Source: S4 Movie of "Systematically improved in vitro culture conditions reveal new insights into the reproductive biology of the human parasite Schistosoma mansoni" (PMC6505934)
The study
The authors develop a culture medium (ABC169: Basch's medium 169 plus ascorbic acid, red blood cells and a cholesterol/LDL concentrate) for adult blood flukes, which have separate sexes, and use it to study how male worms influence the sexual development of females.

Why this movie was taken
It belongs to experiments in which males were cut and pieces of them were cultured with immature virgin females recovered from mice with single-sex infections. Here the male piece is a posterior segment. The frames show one field in greyscale, with no fluorescent marker described, no panels and no labels. Small dark objects also lie in the dish; neither the caption nor a label identifies them. The day of culture, frame interval, playback speed and scale are not stated, and no clock or scale bar is printed.

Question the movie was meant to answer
How do an immature female and an amputated posterior male segment behave and lie relative to each other when kept together in culture?

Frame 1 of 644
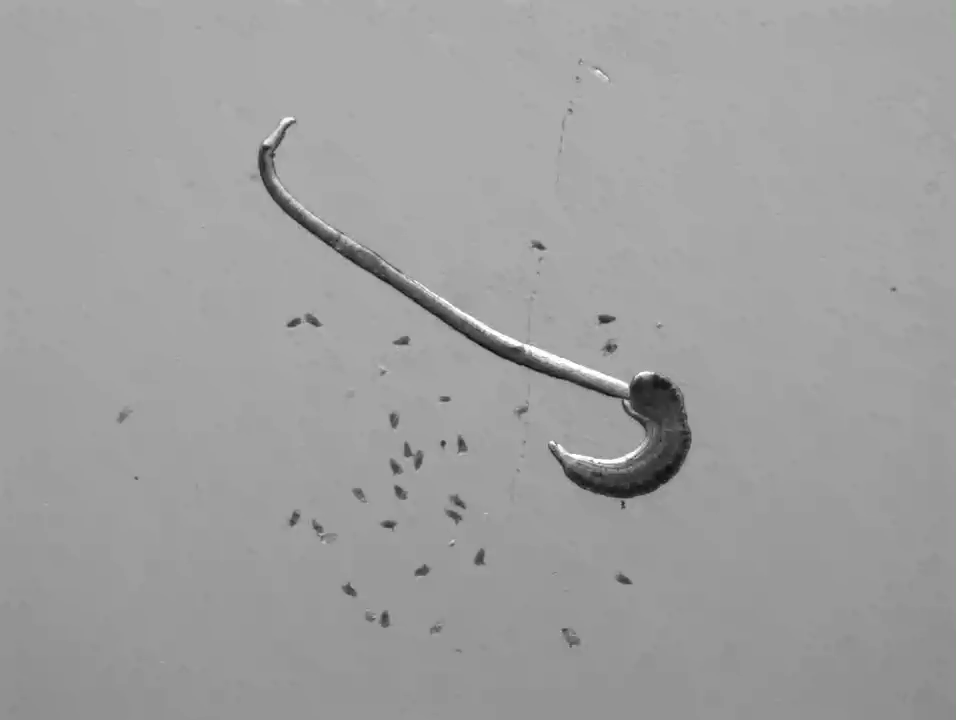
Schistosomes have separate sexes, and the female's maturation depends on the male. The muscular male folds the edges of his body into a ventral trough, the gynecophoral canal, that holds the slender female. Work on intact pairs shows that sustained pairing drives her ovary and vitellaria (yolk-cell glands) to mature; virgin females from single-sex infections stay stunted and lay no eggs (PMC3283563). Cutting the male asks whether a posterior segment, presumably without head ganglia or testes, can still hold a virgin female and give her that signal.

At the start the partners are already associated. The thick, strongly curved body is most likely the male segment, its blunt end probably the amputated one and its tapered end the tail. The thin worm is the female, and her free end is her head: it narrows into a forebody with a small projection at its base, as expected of the ventral sucker. Her hind end enters the segment's blunt end beside a fold that looks like a canal lip. This is the polarity of an intact pair, with her head toward his front.

The scattered dark bodies are about as long as she is wide, and several carry a side spine, so most are probably S. mansoni eggs. If they are hers, her reproductive system has already been activated, but this frame cannot show who laid them or whether the segment grips actively.

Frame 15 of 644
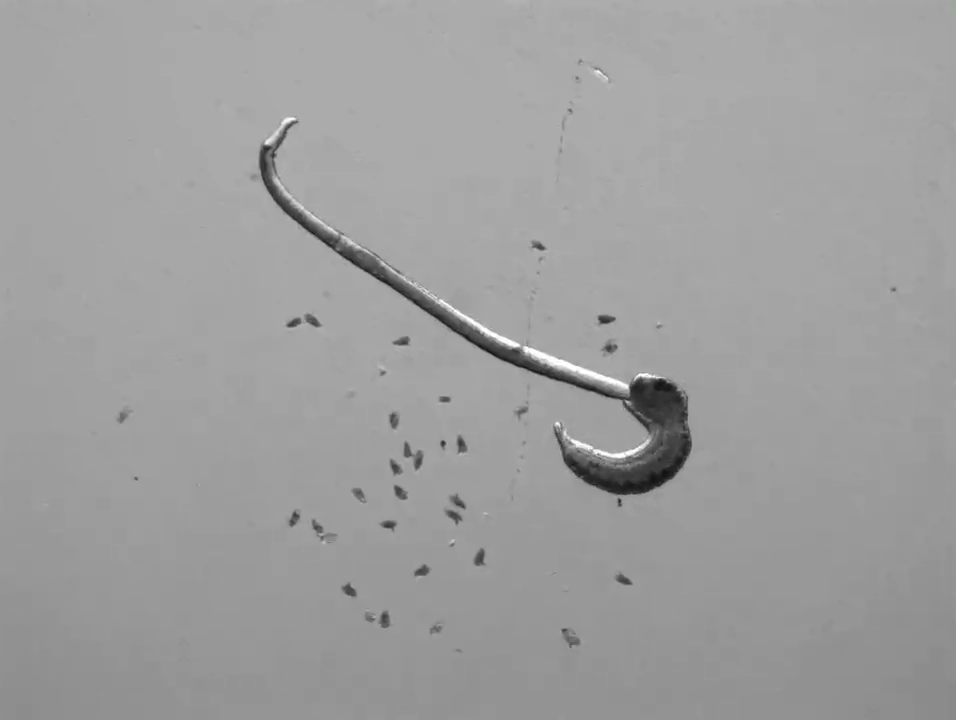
The male segment is still live, contracting muscle. It tightens its curl, slowly at first and then more clearly, swinging the tapered end inward toward the female's free body. The blunt end changes shape as well: its rim flattens, a notch deepens along the outer margin behind it, and the thin fold on the inner side stretches into a wider web, possibly the lip of the gynecophoral canal.

The female's free length barely moves, so she is not pulling the segment into this bend. Longitudinal muscle shortening along the concave side, probably the ventral one, would explain it. With the cerebral ganglia presumably gone, the drive probably comes from the nerve cords remaining in the segment, or from the muscle itself.

She remains lodged at the blunt end throughout, neither slipping out nor visibly drawn further in. The contact therefore withstands the segment's movement, though this does not yet separate active clasping from simple entrapment.

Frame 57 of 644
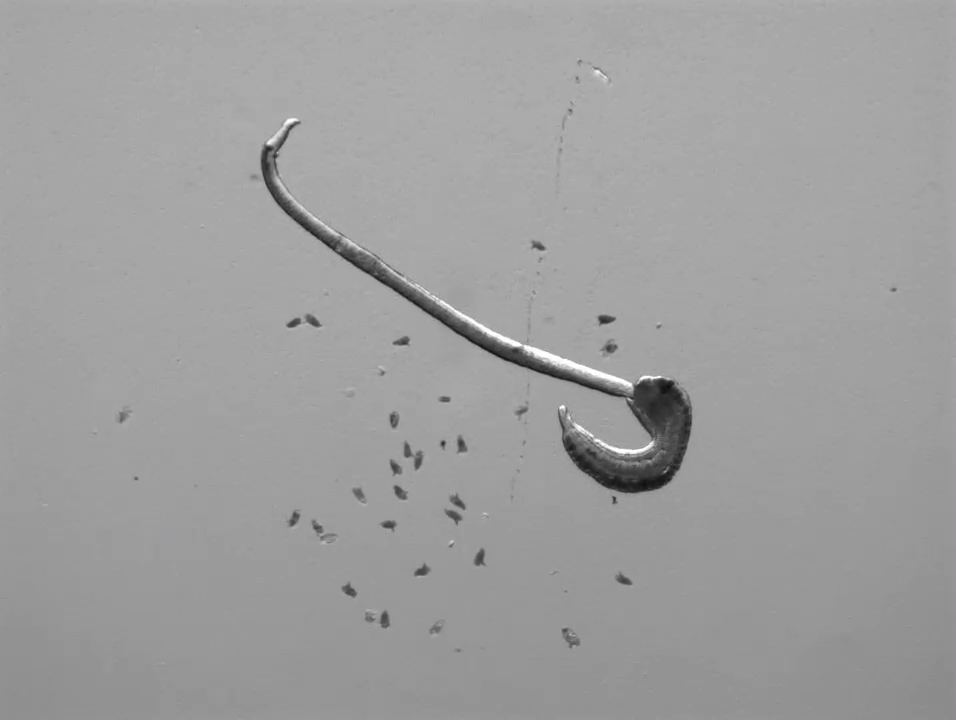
The male segment goes on bending slowly while a waist forms behind its blunt end. The notch on the outer margin smooths out, but the body there narrows by several percent as the part in front of it widens, so the contraction has probably spread around the body instead of letting go. Circular muscle tightening at the waist and pushing tissue forward would explain both changes, although a slight roll of the body could mimic part of the narrowing. Meanwhile the tapered tail rises further toward the female's free body and the gap halves, without contact, as longitudinal muscle on the concave side shortens.

The female stays nearly still and remains held at the same place, so the hold is stable as the segment reshapes around it. Her free body is not being drawn in. How much of her hind end already lies inside the canal cannot be seen.

The side spines on the scattered bodies fit the lateral spine of S. mansoni eggs, and no new ones appear.

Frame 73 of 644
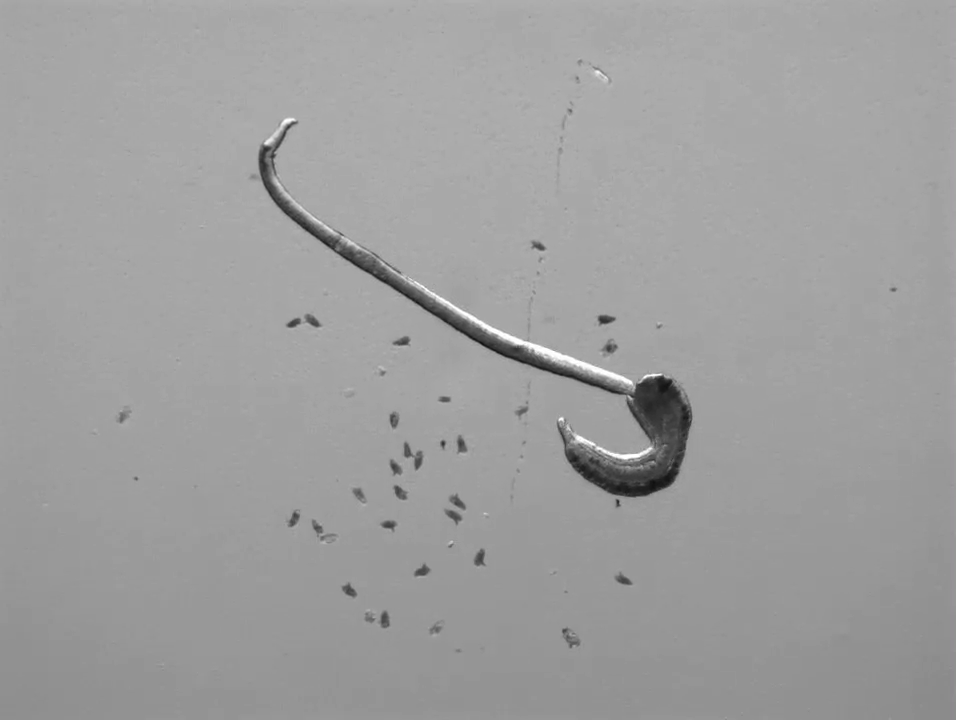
The male segment now partly reverses its curl. Its tapered tail, which had been rising toward the female, sinks back, slowly at first and then faster, and the gap between them widens. The outer curve bulges slightly farther out, nudging or washing along the small particle beside it, while the rim of the blunt end rounds up. Relaxation of the concave-side longitudinal muscle would explain the opening, perhaps helped by shortening on the opposite side. A bend that tightens and then eases suggests continuing muscle activity rather than a one-way contracture from injury, although elastic recoil could produce part of the return.

The female stays attached at the blunt end, so her hold there does not depend on the tail remaining tightly curled. Her far end shifts only slightly outward, too little to tell her own movement from a small push passed along her body. She is still neither drawn in nor released.

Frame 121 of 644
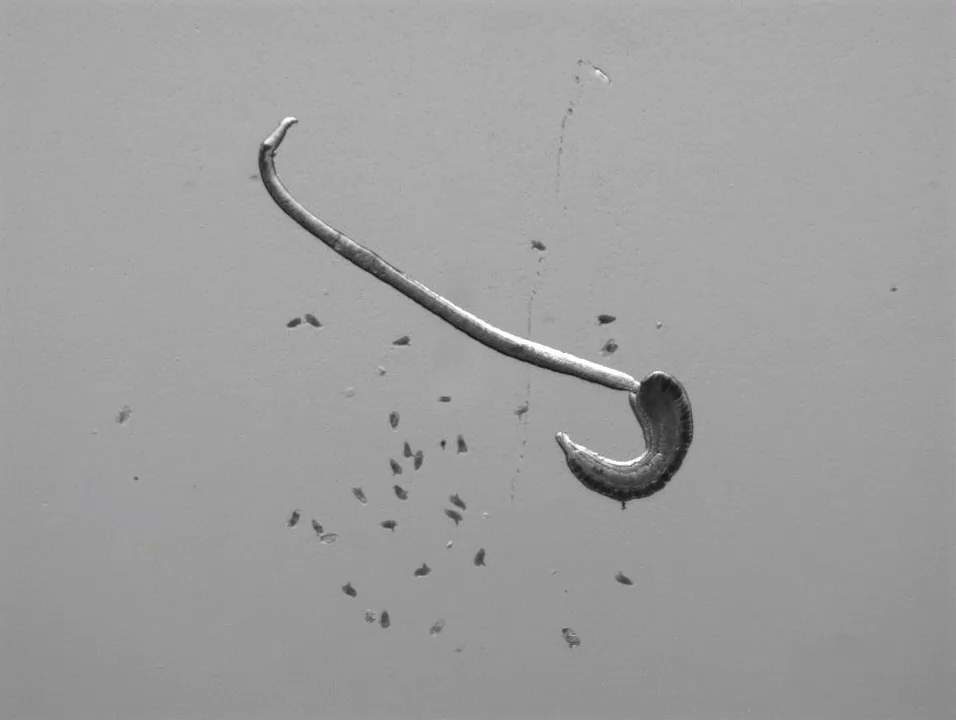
The male segment finishes its partial uncurling and settles into a smoother, more open hook, while the waist behind its blunt end moves toward the tail. The waist shifts from about a third to two fifths of the way along the segment, and the broad front behind the cut lengthens to fill the space. A ring of circular-muscle contraction travelling tailward, like a slow peristaltic wave, would explain this; with the head gone, it would have to be driven by the remaining nerve cords or by the muscle itself. The tail sinks away from the female during the first half of the interval, then nearly stops. The inner fold now runs as a more continuous line into the bend, which would suit a lip of the gynecophoral canal, though tilting could also expose it.

The blunt end shifts slightly outward and the female's held end follows, tapering to a thin neck at the contact. She therefore seems mechanically coupled to the segment and perhaps gently tugged, but her head end hardly moves, and most of her body remains outside the canal.

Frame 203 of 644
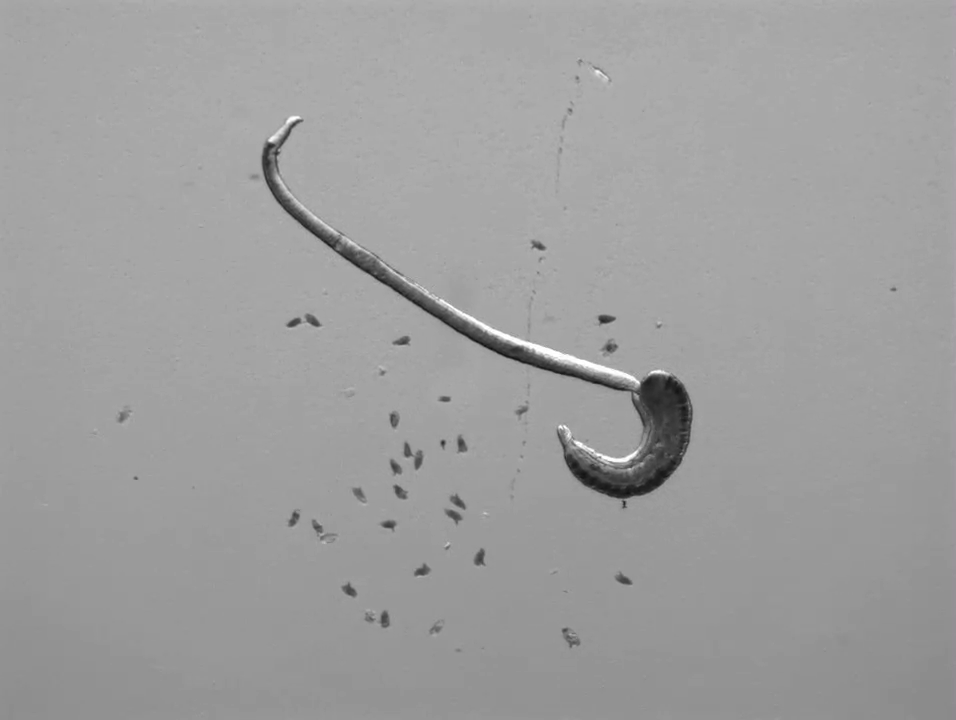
The male segment keeps flexing, but only gently, with its open hook preserved. The waist stops moving and gradually fills out, so the tailward contraction has probably died away partway along the segment, without reaching the tail. The tail sinks a little further, then lifts toward the female, drops part of the way back and begins to rise again, while its tip forms a blunt finger. Small reversals of this kind suggest longitudinal muscle shortening and relaxing in turn, so the segment did not simply come to rest after uncurling.

The female's held end remains at the blunt end, with its thin neck unchanged. Her head end edges slightly toward the segment, perhaps through weak contraction of her own, since the contact hardly moves. She passes into the canal beside the same fold as before, with no more of her enclosed as far as can be seen, and the count of egg-like bodies does not visibly rise.

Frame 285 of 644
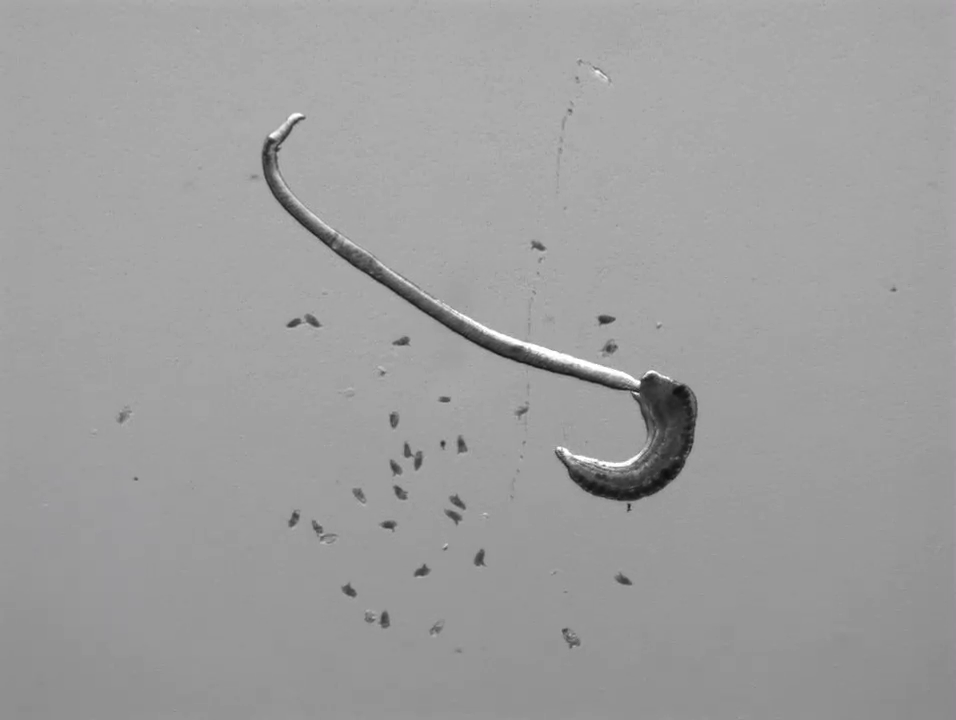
The male segment starts another cycle of movement, and its two ends now act separately. The tail sinks from the female, recovers briefly, then drops faster, opening the hook. From about midway, the blunt end changes from a smooth dome to a flattened, angular edge, with a small lobe projecting beside the female's contact and a dark shoulder behind it. The notch at frame 15 came with a tightening curl, whereas this similar dent comes with an opening one. The blunt end therefore probably contracts under local control near the presumed cut. The dark shoulder could be folded tissue or pigmented gut contents pushed aside.

The female's neck stays put throughout this reshaping, and her body hardly moves. The hold is thus robust, but she makes no visible effort to enter or leave the canal.

The particle under the outer curve shifts with the body while nearby egg-like bodies stay still, so it may be loosely stuck or pushed.

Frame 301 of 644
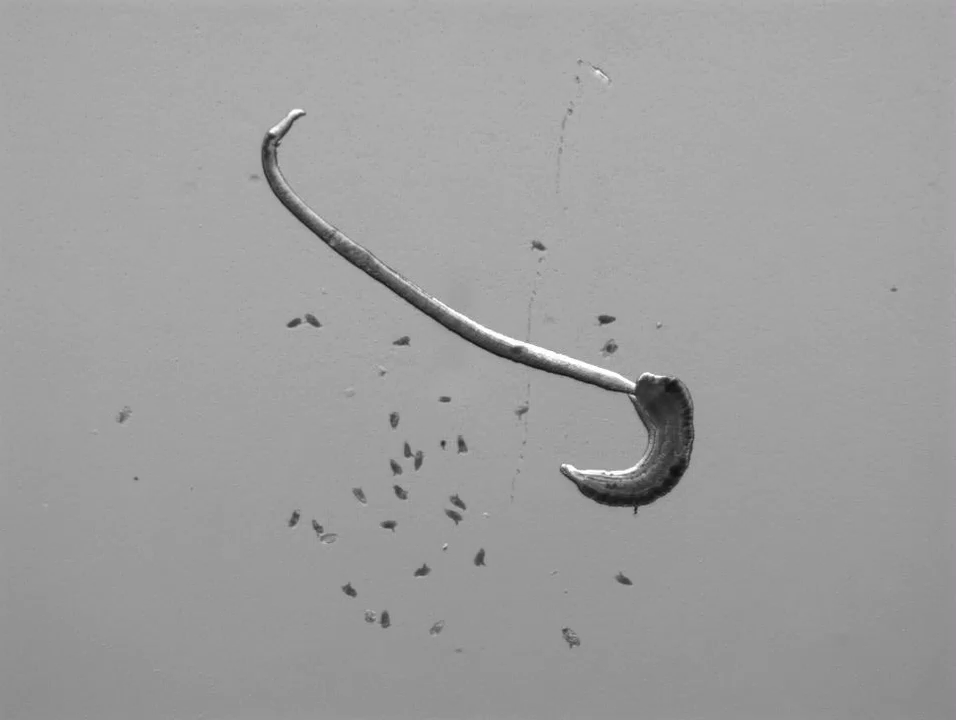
The male segment continues the same opening stroke, with the tail sinking steadily away from the female and the inner side of the bend straightening. The outer curve sags with it, and the blunt end shifts slightly toward her, its projecting lobe merging into a flatter, squarer rim. Continued lengthening of the concave-side muscle, with local contraction near the presumed cut, would explain both. The dark shoulder now spreads along the rim, and small dark patches become clearer in the bend. These could be pigmented gut contents displaced by the squeezing, though folding or tilting of the body could also reveal them.

The female's neck moves with the blunt end and looks shorter and less drawn out, while her far end edges outward. A small push along her body, or her own weak contraction, could produce this. She stays attached without entering the canal.

The particle below the bend again travels with the body while nearby egg-like bodies stay put, which strengthens the case that it is stuck on.

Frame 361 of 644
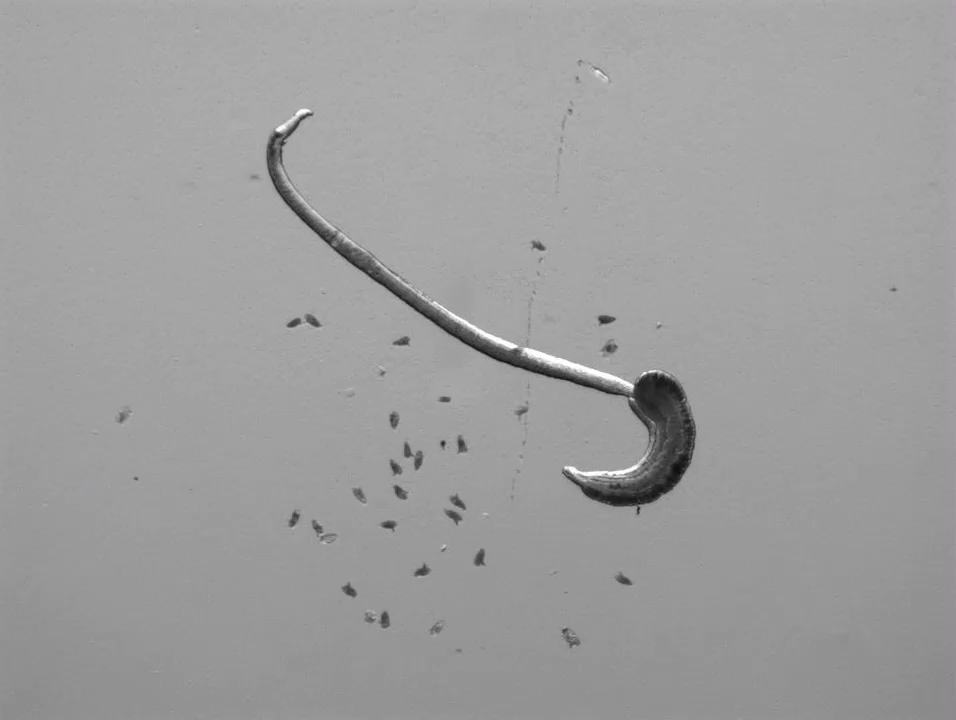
The male segment ends its opening stroke and begins to curl again. Its tail sinks a little further until about midway, then rises toward the female, almost back to where it began. As the tail turns, the squared blunt end loses its projecting lobe and rounds into a smooth dome. Relaxation of the local contraction near the presumed cut, with renewed shortening along the concave side, would explain both. The dark shoulder breaks up as the rim rounds, so it was a reversible effect of squeezing, whether folded tissue or displaced gut contents, and not fixed damage.

The female's neck stays attached as the rim reshapes, so her hold does not depend on that lobe. Late in the interval her far end shifts toward the segment, and her midbody slips slightly past a dark spot that stays in place. The spot is thus probably something lying against her, though rolling of her body could look similar. These shifts suggest weak movement of her own or a slight pull from the segment, but not entry into the canal.

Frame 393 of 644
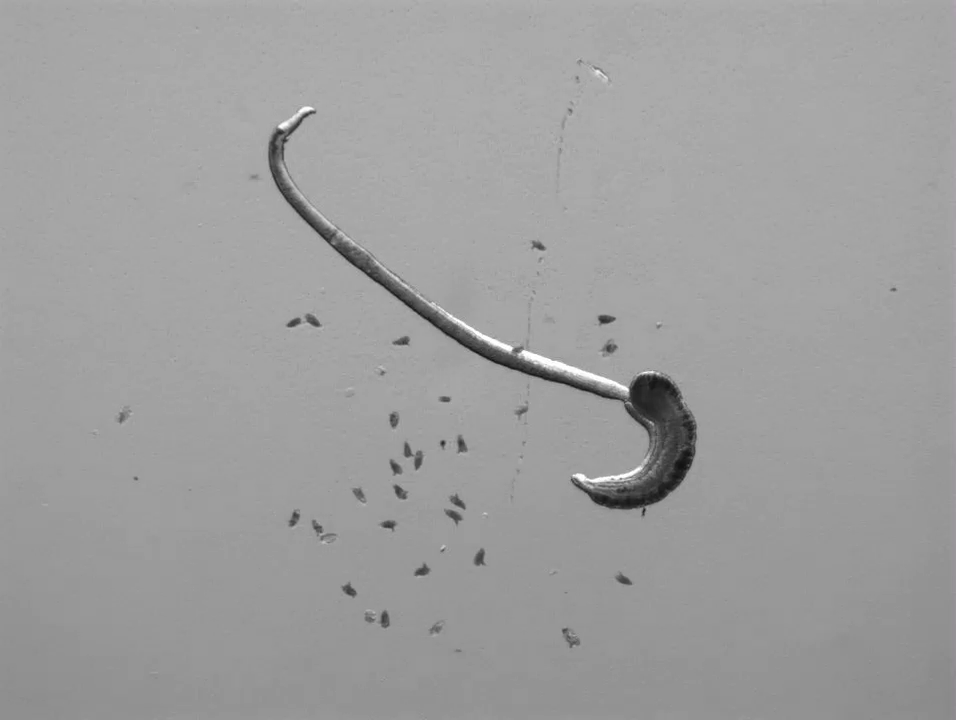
The renewed curl does not continue. The male segment draws its tail tip back toward the bend and slightly away from the female, in small steps over most of the interval, while the blunt end leans toward her and a shallow kink forms in the outer margin behind it. Longitudinal shortening in the tail, with separate bending near the presumed cut, would explain this, and it again suggests short, locally driven contractions instead of one sustained clasping movement.

The female's held end is pushed back along her own axis without coming loose, and her far end shifts slightly inward. Her ends come a little closer together as her midbody bows slightly past the dark spot, which stays in place. Compression by the segment could cause this, though weak shortening of her own muscle could contribute. The contact transmits movement in both directions, pull earlier and push now, yet she does not enter the canal.

The particle under the bend again moves with the body, as expected if it is stuck on.

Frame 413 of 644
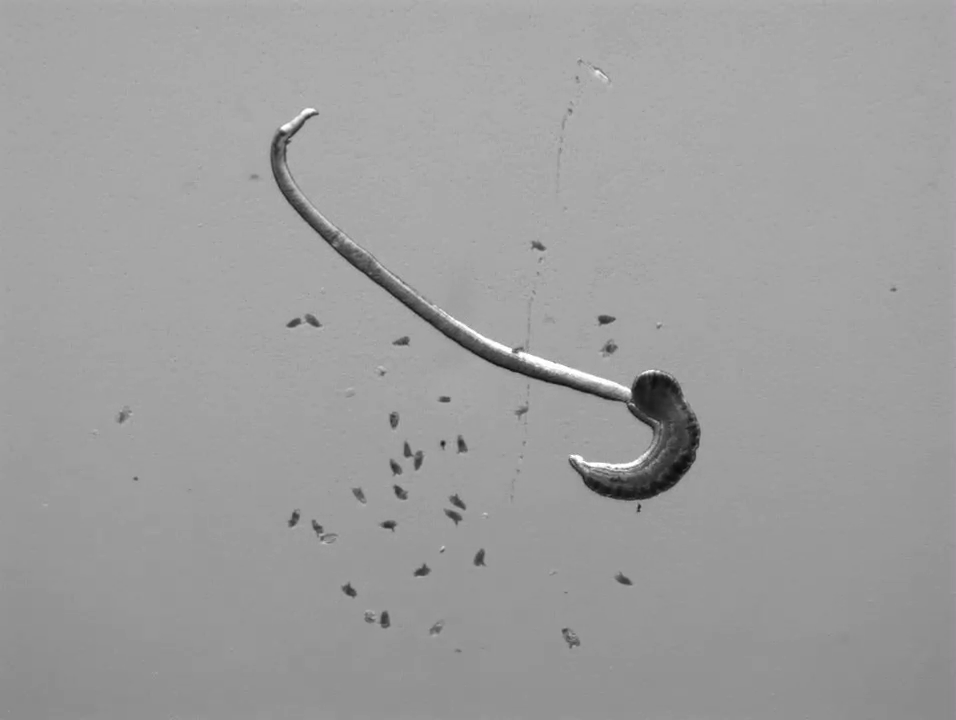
The male segment resumes curling, and this time the movement is sustained. Its tail rises steadily toward the female, a little faster near the end, while the bend bulges outward and its underside lifts. Shortening along the concave side explains this tightening best. The outer margin is scalloped and the kink behind the blunt end persists, so the blunt end keeps its own posture as the rest bends. The curl that stalled earlier was therefore an interruption, not exhaustion of the muscle.

The female's held end follows the blunt end slightly outward, and her far end shifts the same way by a similar small amount. She is probably being pulled along her axis nearly as a unit, the reverse of the earlier push, with no sign that more of her enters the canal.

The particle under the bend follows the body only partly, and a narrow gap opens between them. It therefore seems loosely tethered, perhaps by mucus, or carried by fluid, and not firmly stuck on as I suggested.

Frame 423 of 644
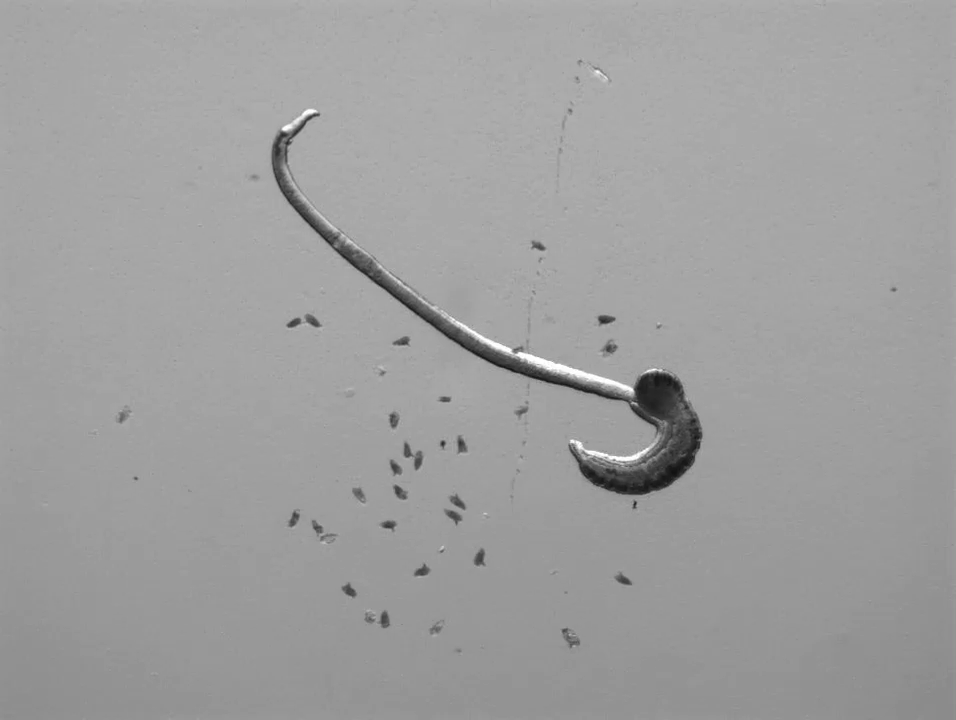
The male segment carries the same curl further at a steady pace, so this is one sustained contraction and no longer the stop-start movement seen before it. Its tail keeps rising toward the female, its underside lifts and its bend bulges slightly outward, as expected if the concave-side longitudinal muscle is still shortening along much of its length. The blunt end does not join this curl. It rounds into a more distinct knob as the kink behind it persists, which suggests separate local tone near the presumed cut.

The female's held end again follows the blunt end outward, and her far end and upper curve shift the same way by a similar small amount. She is probably being towed along her axis, without visible stretching, slipping free or further entry into the canal. The tail is approaching her but does not yet touch or enclose her.

The nearby particle follows the lifting underside across a narrow gap while neighbouring egg-like bodies stay still, which favours a loose tether or local fluid drag over firm attachment.

